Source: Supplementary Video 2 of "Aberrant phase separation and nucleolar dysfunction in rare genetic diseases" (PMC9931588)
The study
The authors examine frameshift variants in HMGB1, a DNA-binding protein, found in people with a rare malformation syndrome. The frameshift replaces the protein's disordered acidic C-terminal tail with an arginine-rich basic one. They compare wild-type and mutant protein in the test tube and in cultured human cells.

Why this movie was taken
It is part of the description of where the mutant protein is in living cells, followed over hours that include cell division. The cells are U2OS (human osteosarcoma line) from a single-cell clone carrying an integrated, doxycycline-inducible transgene for mutant HMGB1 fused to eGFP. Green is the eGFP-tagged mutant protein; no other marker is shown. One panel, 20x objective, one image every 15 min. The printed clock (hh:mm) is time after adding doxycycline and runs from 15:00 to 23:00. Scale bar 10 µm. No wild-type control is shown in this movie.

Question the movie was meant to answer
How is mutant HMGB1 distributed in living cells, and does its distribution change over time, including when a cell divides?

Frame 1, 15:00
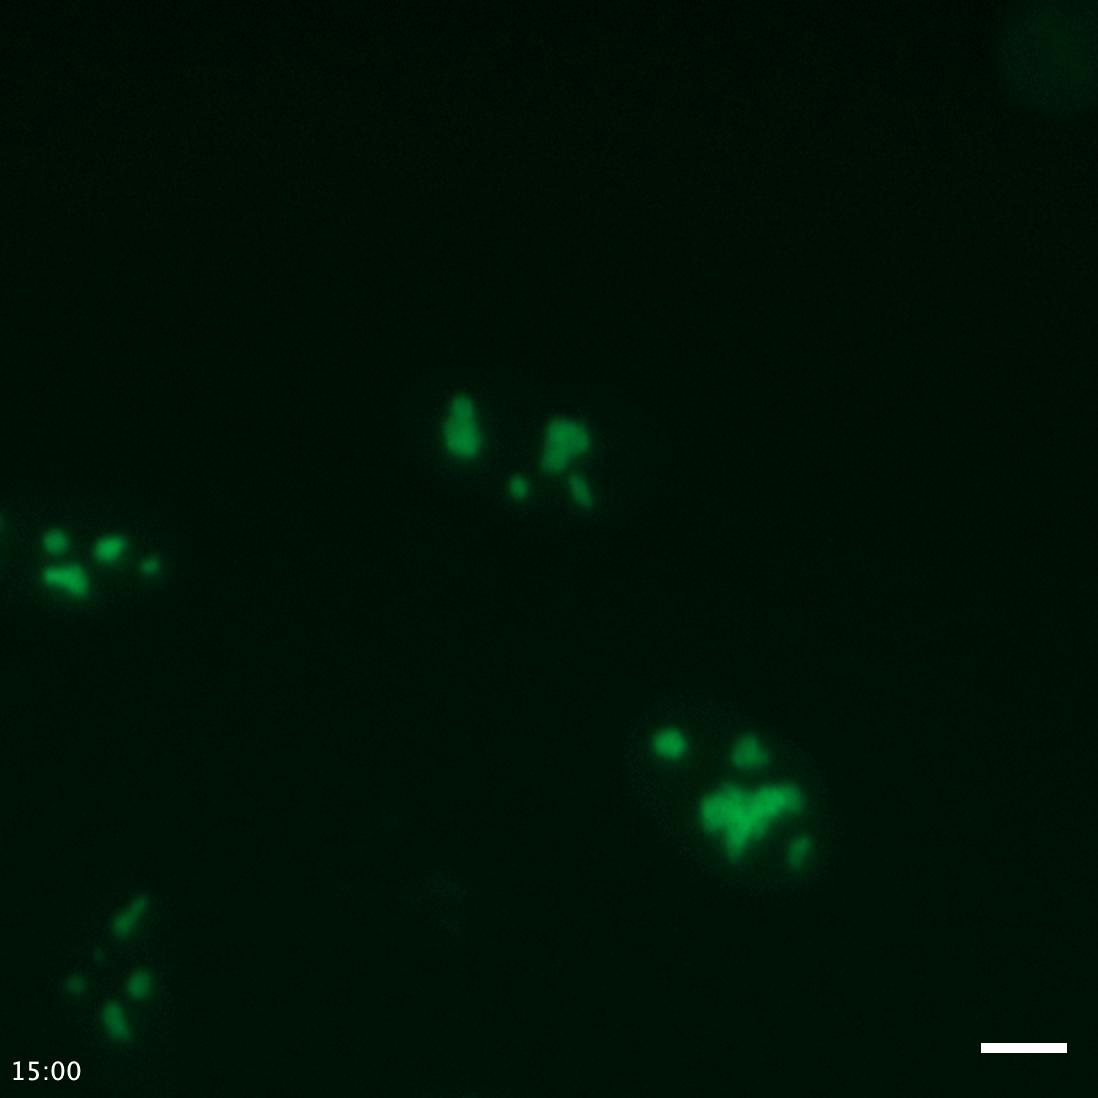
Each bright cluster marks a U2OS nucleus in which mutant HMGB1-eGFP has gathered into a few dense bodies instead of spreading over the chromatin. From other work, wild-type HMGB1 is an abundant, mobile nuclear protein that binds and bends DNA through two HMG boxes. Its acidic tail folds back on those boxes and tempers binding. The frameshift swaps that tail for an arginine-rich one, which should favour RNA and acidic proteins, both plentiful in nucleoli, where ribosomes are made.

After 15 h of doxycycline, the induced protein is already strongly partitioned. The lower-right nucleus holds several compact bodies and one large lobed one about 11 µm across, while its nucleoplasm is only a faint oval haze. The number, size and irregular outlines fit U2OS nucleoli, though no nucleolar marker confirms this. The lobed shapes suggest that the protein fills an existing structure or forms a body that does not readily round up; a still frame cannot tell these apart. Brightness differs among cells, probably reflecting unequal expression.

A faint, diffuse patch in the upper-right corner could be a rounded or out-of-focus cell. Human nucleoli normally disassemble in mitosis, so division will test whether these bodies depend on nucleolar organisation and re-form afterwards.

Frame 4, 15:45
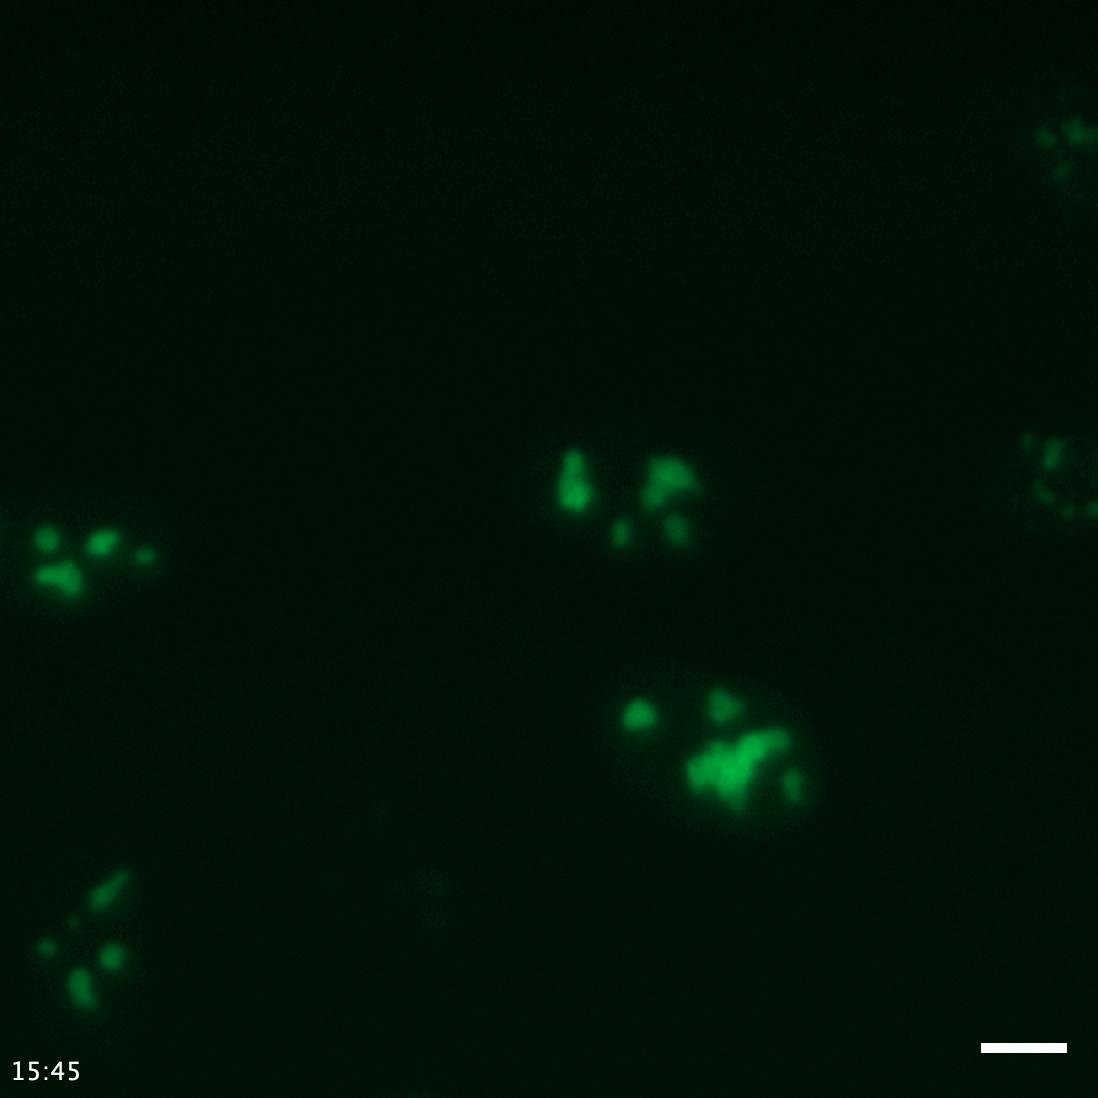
The interphase nuclei keep mutant HMGB1 in the same bodies while the cells crawl. The central nucleus travels roughly 14 µm, yet its four bodies keep their number and arrangement, with only minor reshaping. The large lobed body in the brightest nucleus neither rounds up nor fuses with its neighbours over 45 min. That rules out a fast-flowing, unconstrained droplet, but not a normal liquid-like nucleolus: ordinary human nucleoli take hours to round up after fusing, because the surrounding nucleoplasm is so viscous (PMC6879204). A nucleolar framework or a stiff protein network would look the same here.

The cell in the upper-right corner changes most. At 15:00 mutant protein fills its rounded body; by 15:15 that signal has spread and dimmed, with a mottled area inside, and by 15:30–15:45 a nucleus there holds about three small bodies over fine specks. This order fits a cell leaving mitosis, re-importing the protein and rebuilding nucleoli, although no division was seen and the cell is cut by the edge of the field. A second nucleus, about 40 µm away at the right edge, already has compact bodies when it appears at 15:30, ahead of the corner cell. It more probably crawled in than arose as that cell's sister.

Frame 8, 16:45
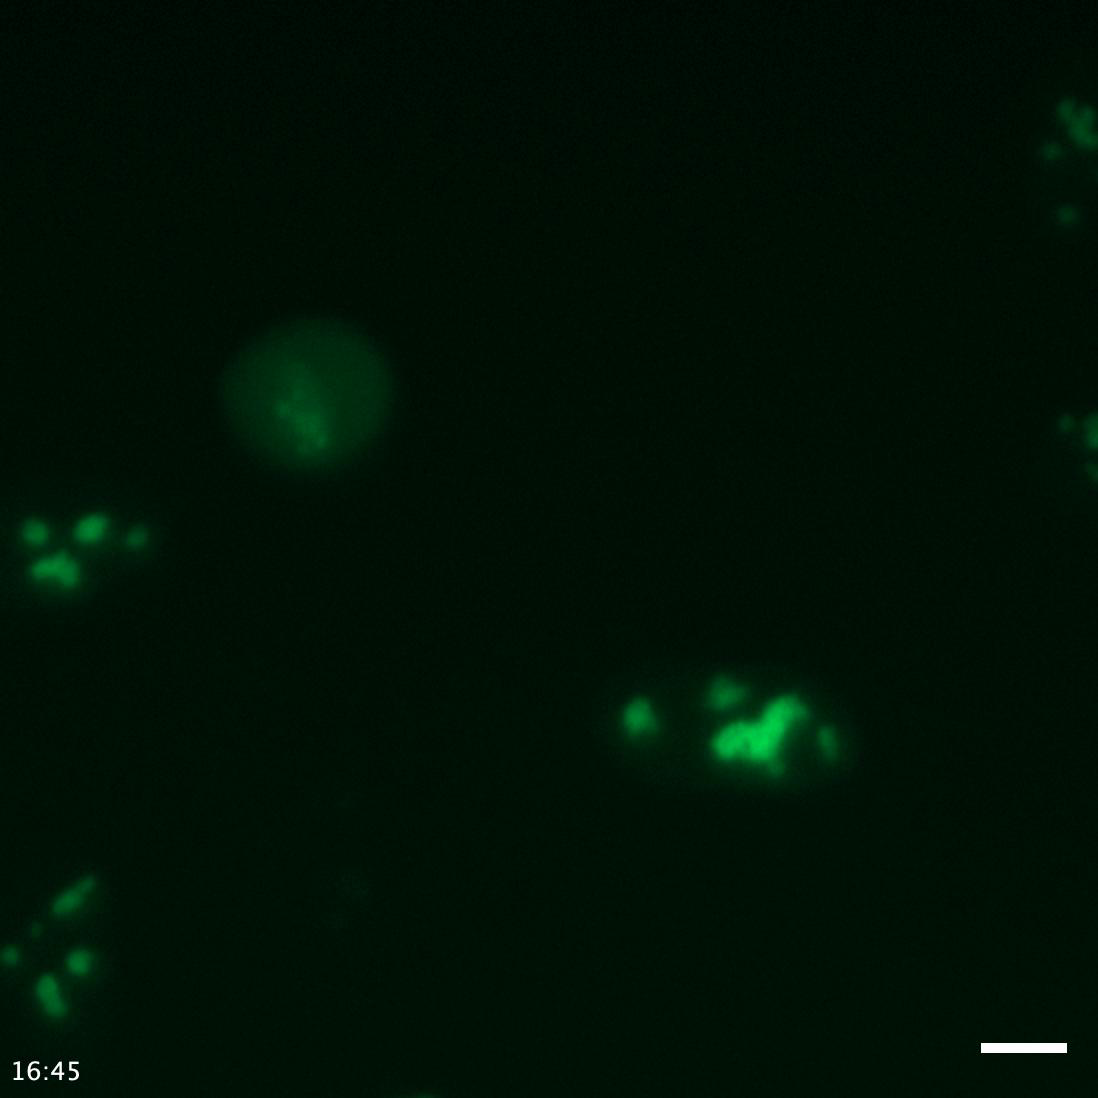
The central cell has most likely entered mitosis, emptying its nuclear bodies. At 16:15 it still holds four dense mutant HMGB1 bodies; by 16:30 these are gone, and a rounded cell about 20 µm wide lies some 30 µm away. Their identity is inferred from one disappearing as the other appears, because the shift falls between frames.

Mutant protein now fills this whole cell, implying that the nuclear envelope has opened. A mottled patch remains brighter and narrows into an irregular band by 16:45, probably protein on condensed chromosomes gathering toward a plate, though no DNA marker confirms this. The HMG boxes could hold it there, or the perichromosomal layer that carries many nucleolar proteins. In other human cells, CDK1 activity shuts down rRNA synthesis and disassembles nucleoli.

Neighbouring interphase nuclei keep their bodies, so the loss is specific to this cell. Slow-relaxing bodies can therefore disperse within about 15 min, arguing against irreversible aggregates.

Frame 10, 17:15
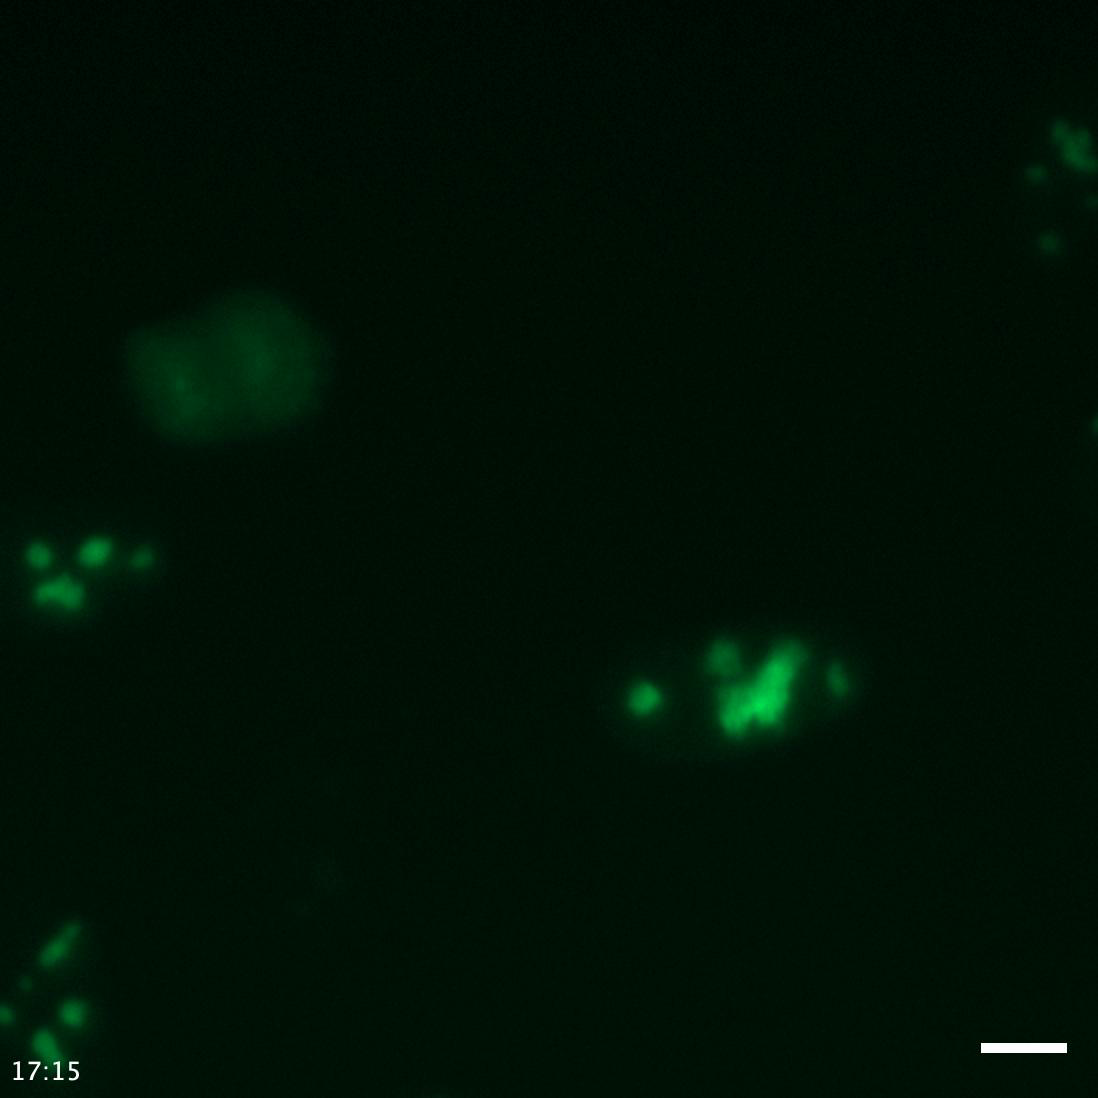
The rounded cell is dividing, which confirms the earlier inference of mitosis. At 17:00 it still carries one oblique band of mutant HMGB1, consistent with a metaphase plate. By 17:15 the cell is two-lobed and about 23 µm long, with the lobes set to either side of the former band and a faint brighter patch in each, roughly 9 µm apart. The spindle has therefore probably separated the chromatids, and the actomyosin ring has begun to pinch the cell between them; anaphase itself fell between frames.

Both lobes receive diffuse mutant protein, and neither has rebuilt dense bodies. The patches suggest that a fraction travels with the chromosomes, though defocus blurs them. In other human cells, nucleoli re-form only as CDK1 activity falls and rRNA synthesis restarts in telophase and early G1, so their absence here is expected.

The interphase nuclei keep their bodies; the brightest nucleus's large body only reshapes slightly, still without rounding up.

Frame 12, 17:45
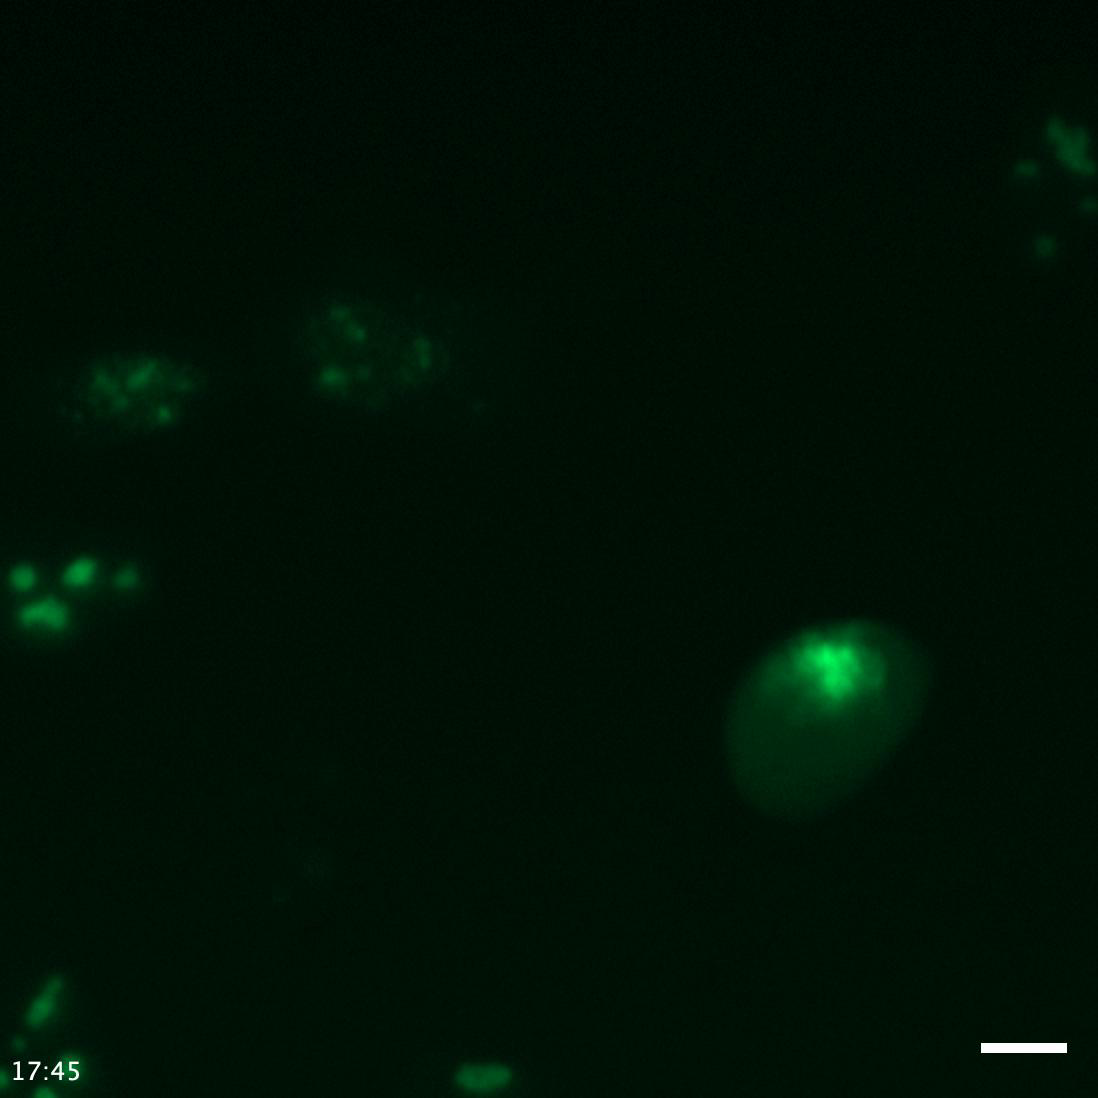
The first cell has completed division, and both daughters are gathering mutant HMGB1 back into nuclear bodies. At 17:30 they are separate and still mostly diffuse, with faint internal streaks; by 17:45 each has flattened and its nucleus holds many small, irregular bodies where the mother had two large and two small ones, while the cytoplasm is nearly empty. Re-formed envelopes have probably re-imported the protein, and rRNA synthesis restarting at several rDNA arrays would give it new binding sites. In other human cells, early nucleoli and prenucleolar bodies are likewise small and numerous. This pattern strengthens the post-mitotic reading of the corner nucleus seen at 15:45.

The brightest cell now enters mitosis, and its bodies change before they disperse. At 17:30 the large body has a ragged outline and has joined the small body beside it; together they cover about 14% more area than at 17:15, the peak brightness falls by about a fifth, and the nuclear total stays nearly the same. A neighbour stays as bright, so defocus of the whole field is unlikely, and early loosening of nucleoli in prophase is a plausible reading. By 17:45 the cell is an oval about 25 µm long, its separate bodies are gone, and mutant protein fills it. A bright, off-centre cluster remains, probably protein on condensed chromosomes, although undissolved nucleolar material could contribute. Interphase neighbours keep their bodies, so the redistribution tracks the cell cycle.

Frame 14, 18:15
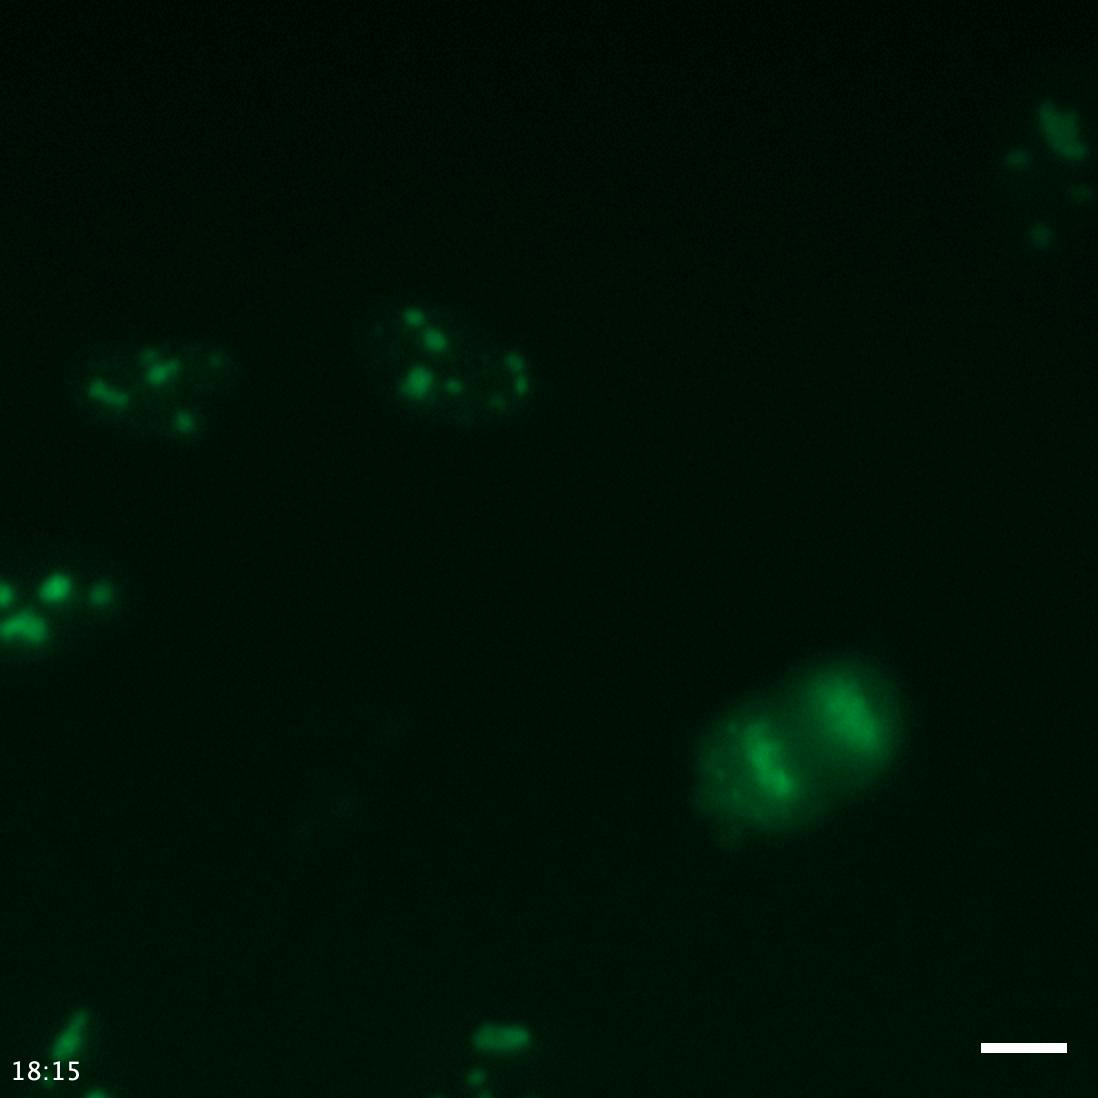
The brightest cell goes through the rest of chromosome alignment and into late anaphase within 30 min, and mutant HMGB1 marks each step. At 18:00 the cell is round, about 20 µm across, with one irregular band of protein. By 18:15 two parallel bands lie about 10 µm apart, and a shallow waist suggests that furrowing has begun. A cluster that becomes one band and then splits evenly behaves like chromosomes, which weakens the earlier alternative of undissolved nucleolar material. The rest of the protein is diffuse; faint cytoplasmic specks in one half resemble the nucleolus-derived foci known from other cells, though this is a guess.

In the first pair of daughters, the nuclear bodies become brighter and more compact while the fine specks between them fade. Their main bodies keep their relative positions as the cells move, so they probably grow in place by recruiting protein, as nucleoli do from prenucleolar bodies, with some local fusion possible.

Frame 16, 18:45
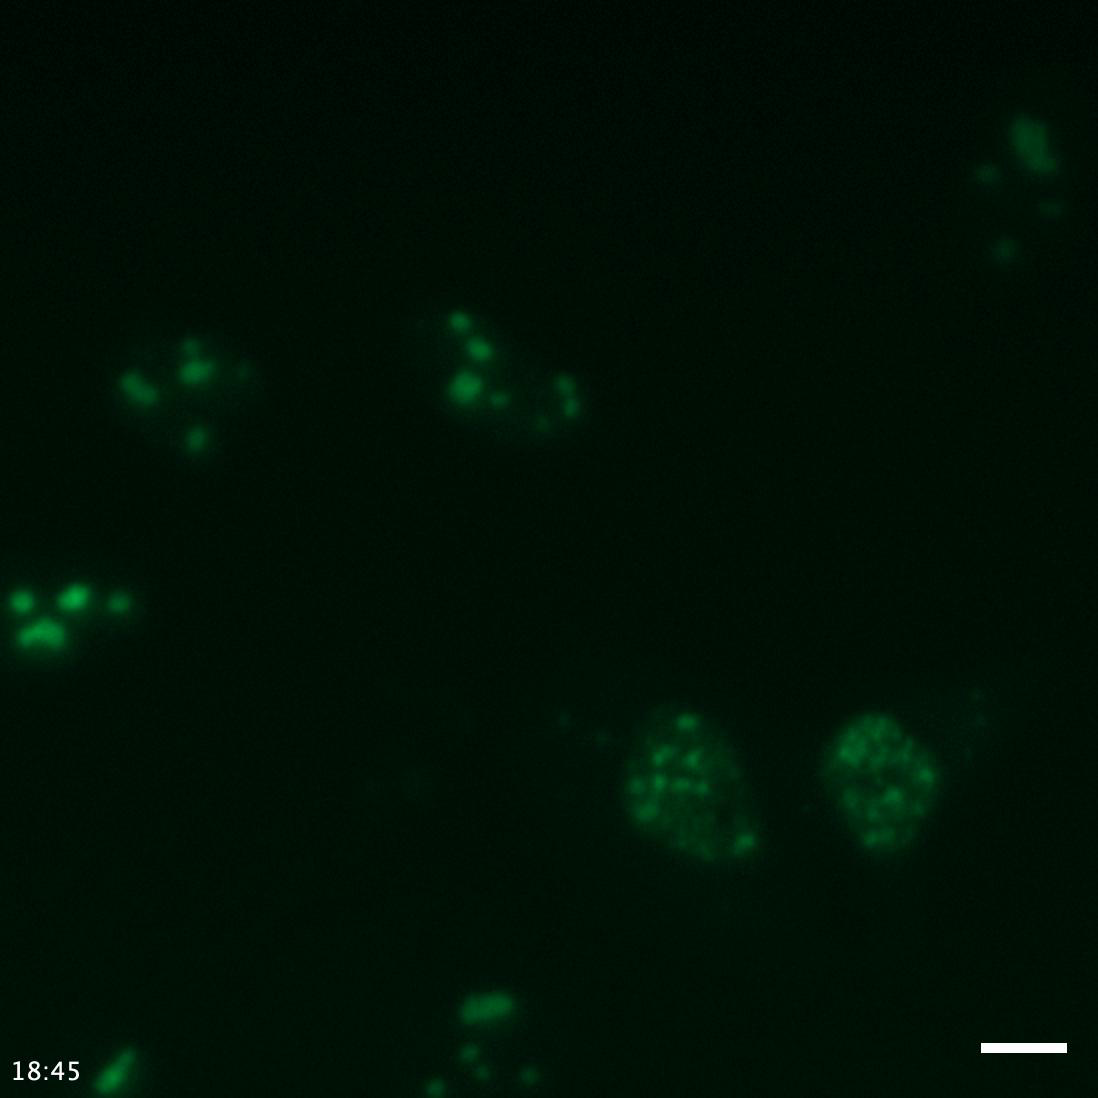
The second cell has finished dividing, and its daughters have pulled most of their mutant HMGB1 back into nuclei. At 18:30 they are separate, with small foci over the chromosomal region but a clear cytoplasmic haze. By 18:45 each has a sharply bounded nucleus, one about 21 µm and its sister about 18 µm long, and a nearly empty cytoplasm. Nuclear import through re-formed envelopes, plus binding inside, would explain this.

Each nucleus now holds roughly a dozen to twenty small bodies, depending on how faint a speck is counted, over a brighter background than in older interphase nuclei. Human cells have up to ten rDNA-bearing chromosome arms per diploid set (PMC13726607), and U2OS cells are aneuploid, so these could be early nucleoli, prenucleolar bodies or a mixture; protein on decondensing chromatin could add to the mottling. A few faint cytoplasmic specks persist outside both nuclei, which suits nucleolus-derived foci without proving it.

In the first daughters, about an hour ahead, the fine specks keep fading while the main bodies keep their arrangement. One rod-like body there shortens and thickens, from about 4.7 by 1.7 µm at 18:15 to 4.2 by 2.0 µm, so at least some bodies relax within tens of minutes, though added protein could also thicken it. Both divisions therefore follow the same course: dispersal, many small sites, then apparently consolidation into fewer.

